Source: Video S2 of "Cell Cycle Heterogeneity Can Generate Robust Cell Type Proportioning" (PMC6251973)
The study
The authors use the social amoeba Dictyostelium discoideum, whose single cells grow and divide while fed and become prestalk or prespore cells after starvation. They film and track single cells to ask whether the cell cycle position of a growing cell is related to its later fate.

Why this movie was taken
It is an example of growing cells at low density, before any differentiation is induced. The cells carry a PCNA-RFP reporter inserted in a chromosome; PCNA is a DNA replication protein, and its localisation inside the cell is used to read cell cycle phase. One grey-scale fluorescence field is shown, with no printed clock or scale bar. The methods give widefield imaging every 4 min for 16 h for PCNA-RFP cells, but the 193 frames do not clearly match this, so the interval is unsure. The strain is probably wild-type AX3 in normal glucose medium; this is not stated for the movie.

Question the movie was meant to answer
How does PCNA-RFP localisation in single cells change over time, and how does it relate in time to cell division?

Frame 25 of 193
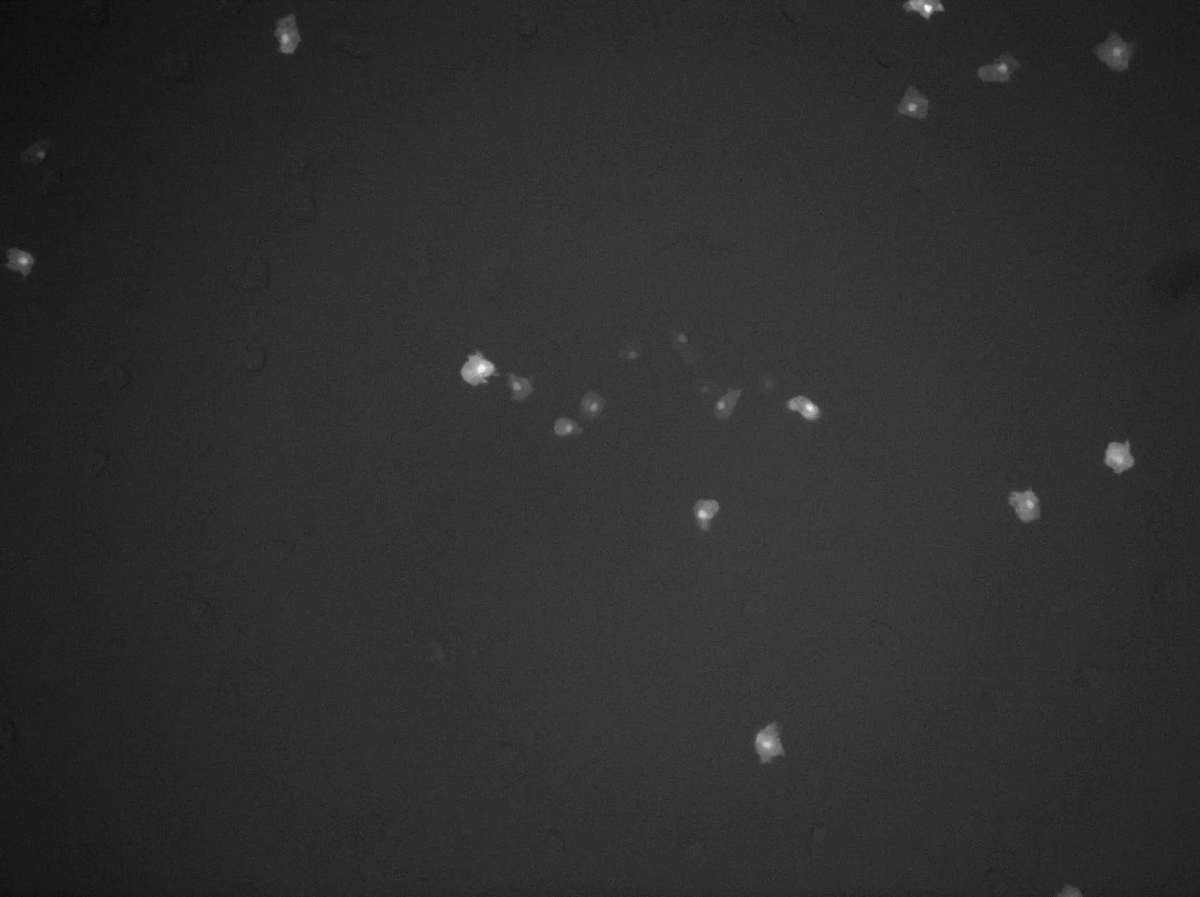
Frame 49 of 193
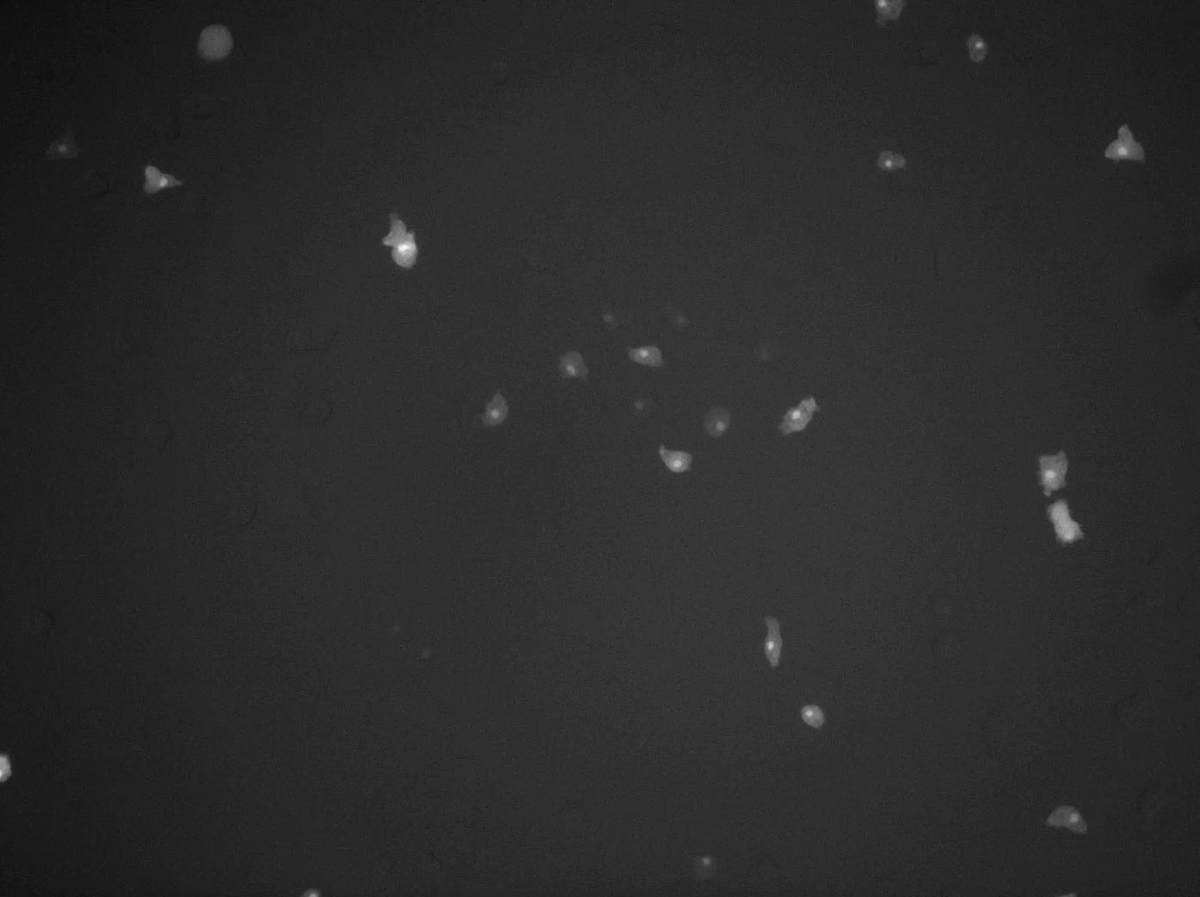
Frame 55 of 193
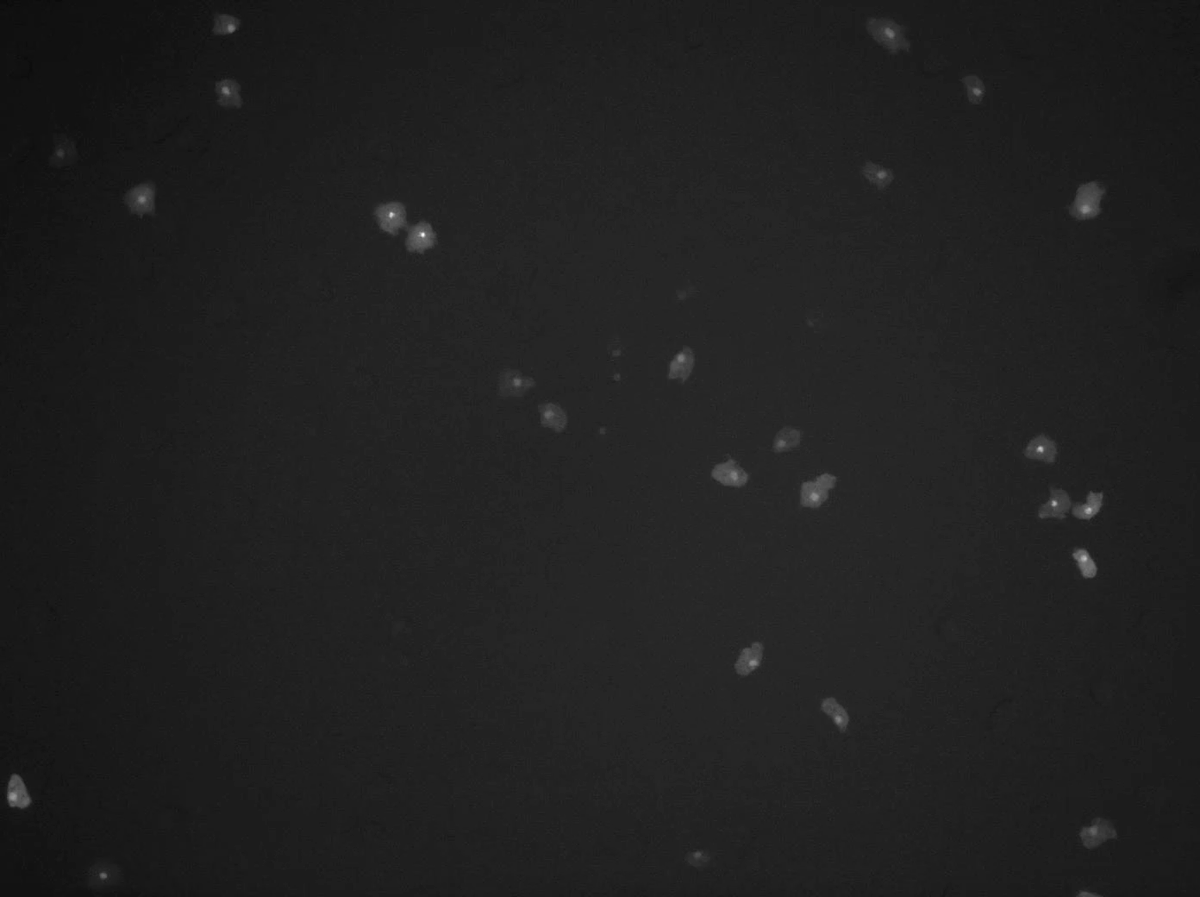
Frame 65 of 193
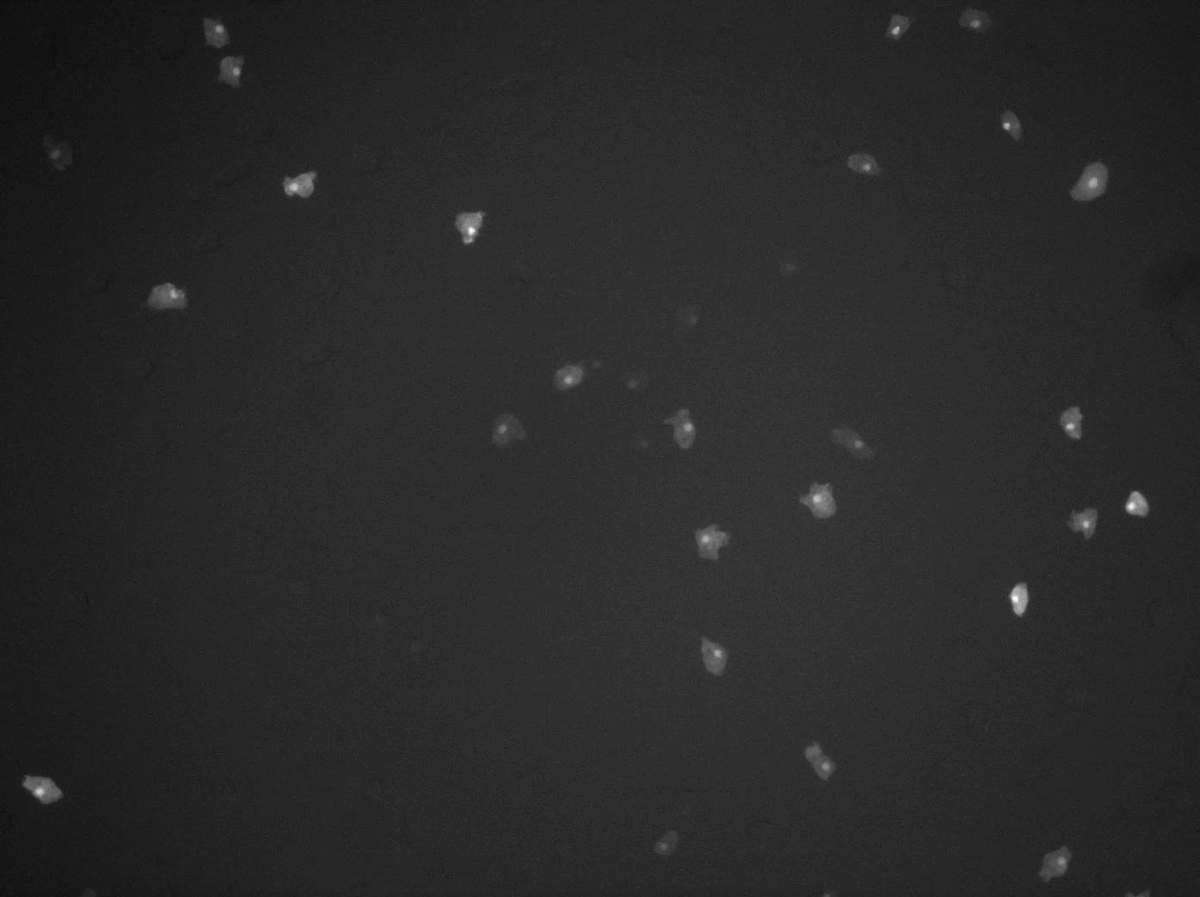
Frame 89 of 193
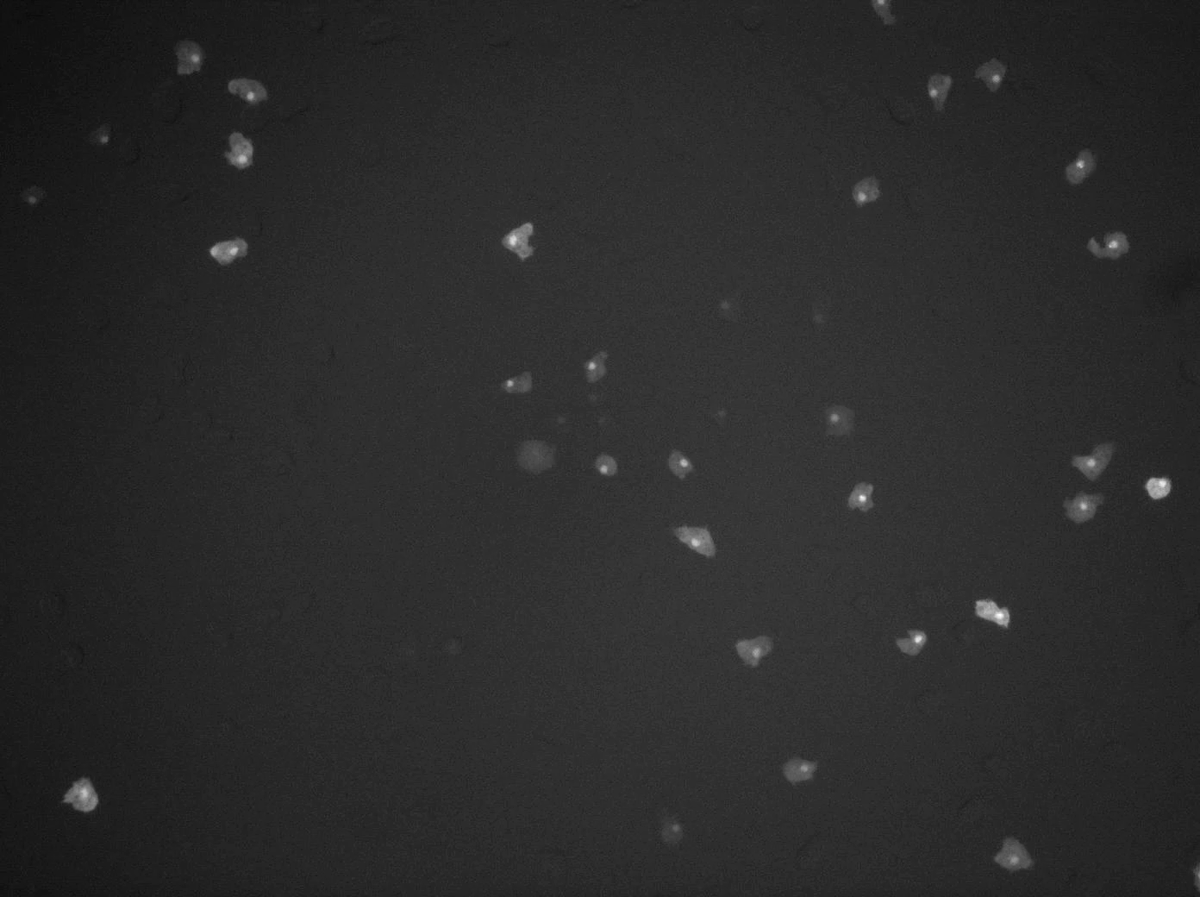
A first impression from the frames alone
The brightest amoeba stays single for about 180 frames and rounds repeatedly without ever losing nuclear PCNA. Frames: the cell contracts to a compact, intense body several times (about 136, 143, 160-161, 181-187), regains an irregular outline each time, keeps a bright centre and never becomes two. It may be the daughter left on screen after the edge division at 15-16, which would make it about 177 frames old, but that link is not proven. Knowledge: growing cells have a long, variable G2 and cycles of roughly 8 h. Inference: it could be held in G2, polyploid, burdened by high reporter, or making aborted attempts at mitotic entry in which the cortex rounds without nuclear release of PCNA. Such a cell would break any rule that reads cycle position from time or size.

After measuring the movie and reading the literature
One amoeba stays undivided for most of film
One growing amoeba is followed for 169 film frames without dividing and without losing its nuclear replication marker, which fits a long ordinary growth phase better than repeated failed divisions, but its DNA and the exact time scale were not measured.

Untested first: no DNA stain, chromosome marker, light-dose control or second PCNA film exists here, so neither ploidy nor the cause of the delay can be decided, and the time scale is inferred.

Growing Dictyostelium cells spend most of a roughly 8 h cycle in G2. The first reader saw a cell from the left border that never divides and proposed G2 arrest, polyploidy or aborted mitosis.

The failure to divide is real for this 1 cell. It is a single cell in 169 of 169 frames, 25-193, with no sustained fall in reporter below 0.79. Real divisions leave a clear mark: in 29 of 31 detected events both daughters carry a very bright nuclear spot; this cell shows that level in 0 of 153 frames after frame 40. PCNA dispersal is a weaker criterion, since 7 of 31 division candidates do not go below the cell's own minimum, at frame 187, where a spot is still visible.

Parts of the description fail. Another cell is brighter until it divides. The edge division at 15-17 belongs to a much dimmer cell. The bright cell may be newborn at 9-13, from its spot signal, but its birth and sister are off-screen and it leaves the field at 19.

Rounding is mixed. It is round in 35% of frames, above 6 of 9 comparison tracks and below 2, and its largest compaction exceeds all 9. So it rounds more than most neighbours, though the strongest compactions mostly miss the frames named and none is followed by a newborn signature. The mitotic cells viewed are instead flat, smooth discs.

It grows, unevenly. Corrected reporter rises about 2.5-fold and area 1.9-fold, with plateaus of about 50 frames; final reporter is 26% above, and area 14% below, a bright mother before division. Of that mother's two daughters, one divides after about 120 frames and one is undivided at 139.

Methods print 4 min per frame, but Fig 3A values fit 5 min and 192 x 5 min is 16 h. The track is 14 h at 5 min, beyond plotted normal-medium cycles (about 12.3 h), but 11.3 h at 4 min, which is within them.

Fig 2, which this movie supports, already has a class of cells over 11 h from division. The best reading, about 65%, is a long G2 of a known kind. A light- or damage-induced delay remains open. What is new is one detailed example, not a slow-cycling class.

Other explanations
1. G2 delay from light, damage or high reporter (about 18%): film-long LED exposure, plateaus, more compaction than most neighbours, long cycles in the field; against, bright neighbours divide, including A's sister. No dose control.
2. Aborted mitotic entry with cortical rounding and PCNA kept in the nucleus (about 6%): compaction is real and the largest of the 10 cells; against, roundness is spread over the film and the strong compactions mostly miss the named frames; the mitotic cells seen by eye are flat, smooth discs. Not excluded between frames or without a chromosome marker.
3. Missed division or swap (about 5%): weak point 119-124; against, no reporter step below 0.79 and no newborn signature (0 of 153 frames).
4. Polyploid or binucleate (about 6%): for, reporter 26% above M; against, area not above M, a single spot in nearly all displayed frames. No DNA stain.
5. Small birth size with adder-like timing, a contributor to the best explanation: area at first full view 494 v 735 px in newborn A; against, corrected reporter is equal (554 v 576) and the cell is at the border, with an uncertain pedestal.

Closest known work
PMC6251973 (source, opened; nearest): same cells and reporter, long variable G2 and a >11 h class; left over is only one traced, undivided cell with its shape and PCNA record. PMC8253765 (opened, passages): near-adder size control, smaller newborns divide later; differs in method and does not treat PCNA or such a cell in the passages read. PMC13186565 (opened, passages): later fate-priming work with cycle-length tracking; no such cell in the passages read. PMC10620154 (abstract only): light prolongs mitosis in human cells, not G2 in Dictyostelium.

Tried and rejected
Nearest-neighbour tracking from frame 17 jumped cells at 19 and was discarded. Peak/median ratio did not separate mitosis (1.92) from interphase B (1.83). Low spot contrast alone also overlaps: 7 of 31 division candidates are not below B's minimum, so the claim now rests on the newborn signature. Raw border intensity made B look very small at birth; flat-fielding removed this in reporter, not in area. My earlier statements that B rounds like its neighbours and that area rose 2.3x (one frame) were too strong and are narrowed.

